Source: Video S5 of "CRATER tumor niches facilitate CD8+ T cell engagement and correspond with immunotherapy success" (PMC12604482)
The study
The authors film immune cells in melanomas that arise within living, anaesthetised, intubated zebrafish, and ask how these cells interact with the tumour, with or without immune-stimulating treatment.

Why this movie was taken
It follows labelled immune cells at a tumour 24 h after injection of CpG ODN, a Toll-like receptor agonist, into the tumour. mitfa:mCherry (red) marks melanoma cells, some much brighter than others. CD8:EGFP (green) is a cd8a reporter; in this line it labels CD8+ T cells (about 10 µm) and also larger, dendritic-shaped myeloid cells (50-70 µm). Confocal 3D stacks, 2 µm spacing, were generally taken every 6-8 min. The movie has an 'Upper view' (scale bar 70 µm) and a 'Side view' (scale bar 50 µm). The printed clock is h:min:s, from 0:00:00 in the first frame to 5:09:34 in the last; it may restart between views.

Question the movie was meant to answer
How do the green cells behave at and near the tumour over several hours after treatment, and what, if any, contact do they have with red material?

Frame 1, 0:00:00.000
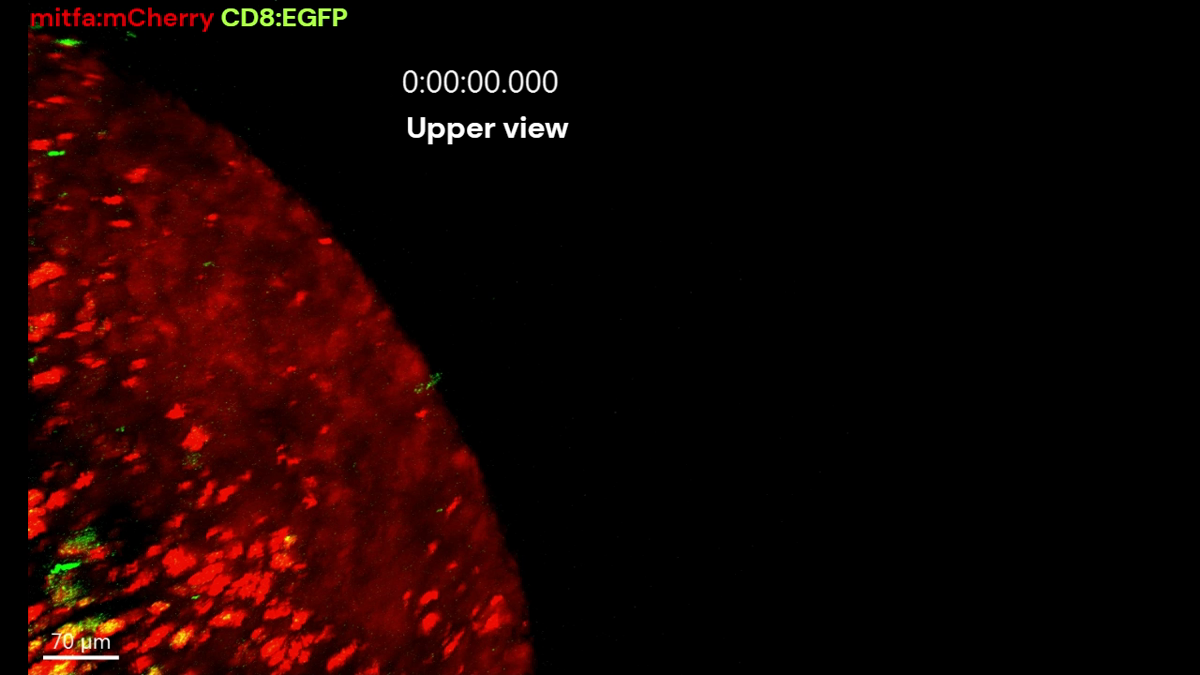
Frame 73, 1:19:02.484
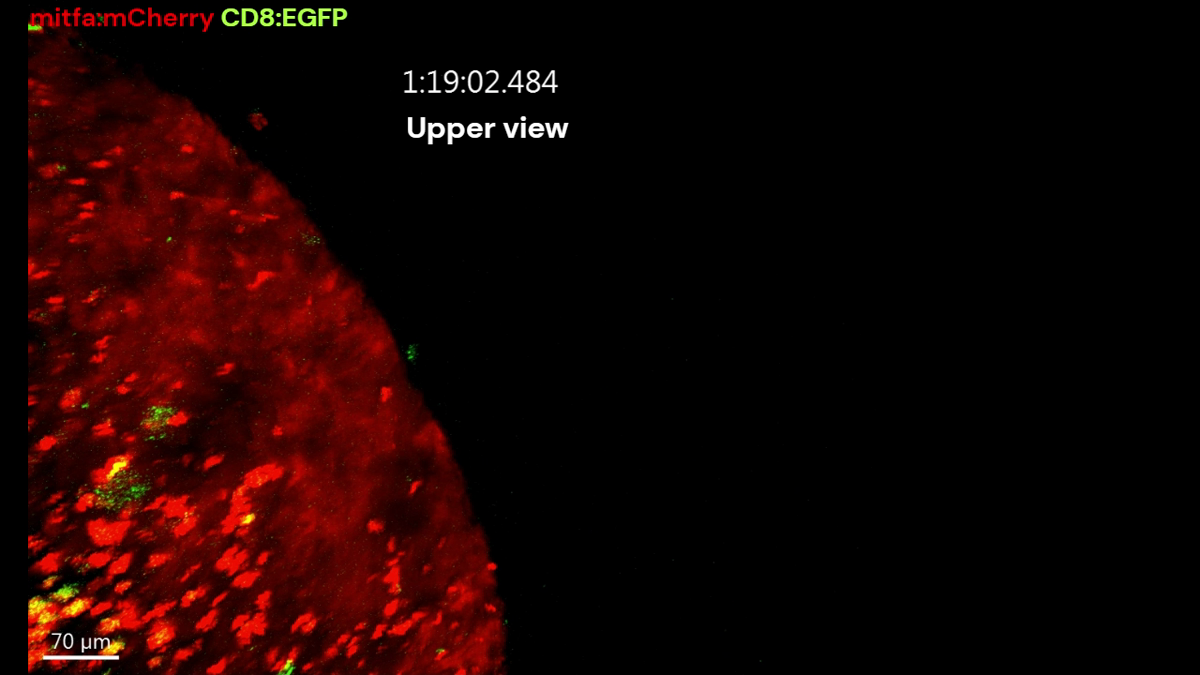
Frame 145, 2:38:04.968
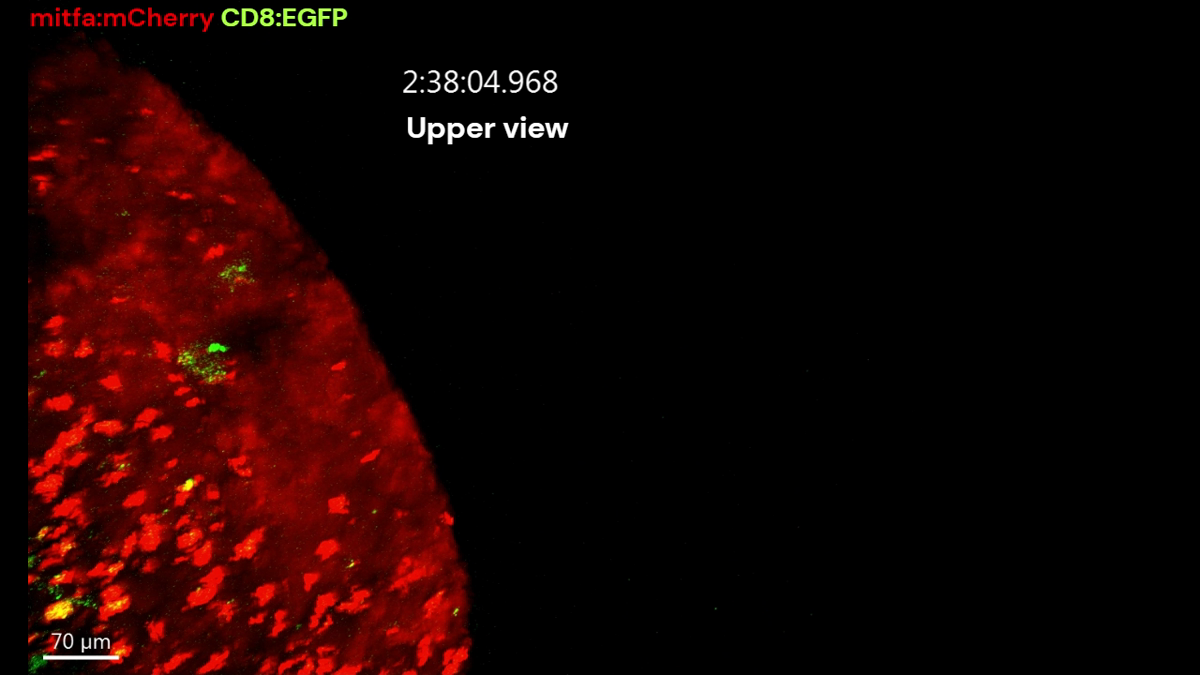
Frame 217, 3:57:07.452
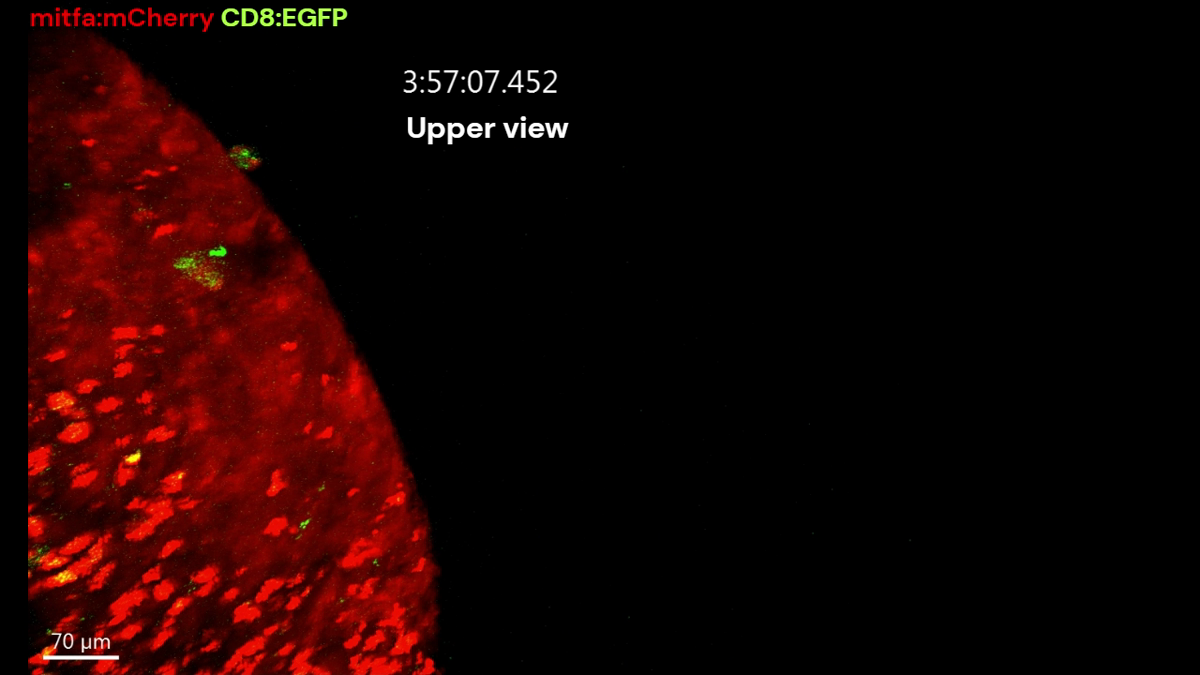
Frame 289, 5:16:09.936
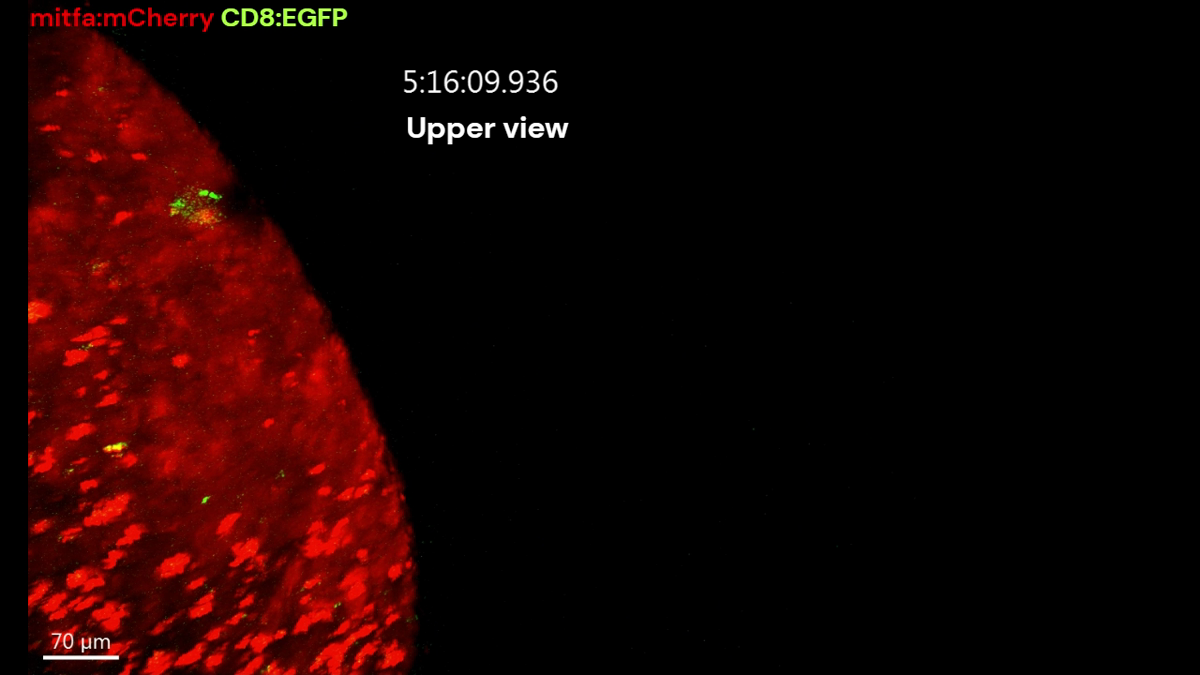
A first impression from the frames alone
An elongated bright EGFP+ cell stays with one granular partner for over five hours while its shape keeps changing. Seen: the bright body remains beside the same patch in both views, extending, bending and compacting, with a dark gap between the pair and the melanoma in the side view. Known: T cells can stay arrested on antigen-presenting cells for hours in other systems. Inference: this could be a T cell-dendritic cell conjugate outside the tumour, where tumour antigen might be presented. The bright body may instead be a protrusion or compartment of the granular cell, because both carry the same reporter.

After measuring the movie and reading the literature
Bright immune-reporter cell keeps beside one granular companion
Above one zebrafish melanoma, a single bright, shape-shifting green body stayed within about ten micrometres of the same speckled patch for about five and a half hours while both slid across the tumour, but the movie cannot show whether this is a T cell held by a dendritic cell.

The bright green body and its speckled neighbour are really there and stay together, but this is one pair in one fish. The file gives 52 upper-view time points over 5 h 36 min, plus a side-view rendering of the same recording. The body lies beside the same patch at 52 of 52 upper and 43 of 43 side samples. Its centre stays 22.6 +/- 2.2 um away in the upper view and about 15 um in the side view. My trackers search locally, so the spread is flattered; enlarged sheets confirm adjacency. The body ranges from 11 to 39 um long, bends, beads and splits, and turns about 60 degrees around the patch. It also becomes shorter, from 24.6 to 17.9 um.

What is missing comes first. No nuclei, lineage reporters or raw stacks are available, so cell number, cell type, membrane contact and antigen presentation are untested. Nor was there a motility control from unattached cells.

Both objects lie about 19 um above the melanoma and slide about 378 um relative to it. A second granular patch moves in the same direction, so part of this travel is probably carriage by overlying tissue; that inference also tempers the paper's description of cells carrying fragments along the border. In the upper view the second patch moves from 42 to as much as 123 um away while the body stays. In the side view, however, its spacing holds at about 50-64 um. Passive co-confinement is therefore a serious rival.

One cell or two? The body is nearly pure green (red/green 0.11); the patch has about equal red and green (0.90) at roughly a quarter of the green intensity. This favours two cells but does not prove it: the body's ratio rises to 0.41 in some frames, and the second patch has some bright green early. A projected gap of 3-6 um late, up to 10.8 um at a stricter threshold, means contact is not shown. The patch may even be autofluorescent.

None of 5 other movies shows an equivalent pair. The source uses this movie for fragment transport and says identity needs confirming; the passages and figures opened (S1, S3, Figure 3) do not show this pair. Stable T cell engagement by tumour-margin dendritic cells is named in the title of a 2012 mouse paper that I could not open. A separate cell retained by a granular neighbour is the best reading (about 50%); an antigen-presenting conjugate is unproven.

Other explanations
1. Passive co-confinement: two unrelated cells carried in one sliding layer with no specific adhesion (about 25%). For: second patch moves with the first (step correlation 0.69) and its side-view spacing stays about 50-64 um. Against: upper-view spacing grows from 42 to as much as 123 um while the body stays.
2. One cell: the bright body is a protrusion or EGFP-rich compartment of the granular cell (about 20%). For: constant adjacency; same reporter; cd8a:EGFP myeloid cells are dendritic and 50-70 um; some bright green in the second patch early. Against: colour and brightness step; projected gap late, although a dim neck below the display floor could join them.
3. Artefact or inert debris (about 5%). Against: EGFP and mCherry are excited simultaneously at 930 nm (Methods), so channel lag is unlikely; repeated frames are only 6-fold holds; the body bends and has little red. The patch itself may be autofluorescent or debris-laden: its R/G near 1 resembles the second patch (1.0-1.4). Not resolved.

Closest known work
Nearest opened: PMC12604482 (the source). Same movie and same overlying cells, read as carriers of mCherry fragments; S3M also places a CD8+ T cell cluster over a large CD8+ dendritic-shaped cell. Left as new: one bright body keeping one granular partner for over five hours while reshaping.
PMC7387409 (opened in part): mouse melanoma; peritumoural T cells are elongated and fast (4.27 um/min), core cells slower (1.36 um/min) and more compact. Same: shape-changing T cells. Differs: no hours-long partner in the passages read.
PMC3311997, Engelhardt 2012 (could not be opened; title seen): marginating tumour dendritic cells cross-present tumour antigens and stably engage tumour-specific T cells. By title the same kind of event; durations not compared.
PMC6682365 (abstract only): stable naive CD4 T cell-migratory DC contacts in lymph node; other cells and tissue.
PMC10110399 (abstract only): Langerhans cells in adult zebrafish scale epidermis engulf axon debris; an alternative identity for the granular cells.

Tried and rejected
First automatic trackers jumped to other objects at about ten time points and lost the second patch; replaced by a tracker seeded by hand and checked by eye. The dark hole beside the pair was not tracked reliably after time point 29, so it is not used. Red/green offset in patches was suspected as channel lag; simultaneous excitation argues against it. Red-green correlation (fine about 0.2-0.5; coarse about 0.4 rising to 0.85) could not separate autofluorescence from EGFP plus mCherry in compressed video. Free green rods in the tumour gave no clean tracks, so there is no motility control: the body's retention was not compared with unattached cells.

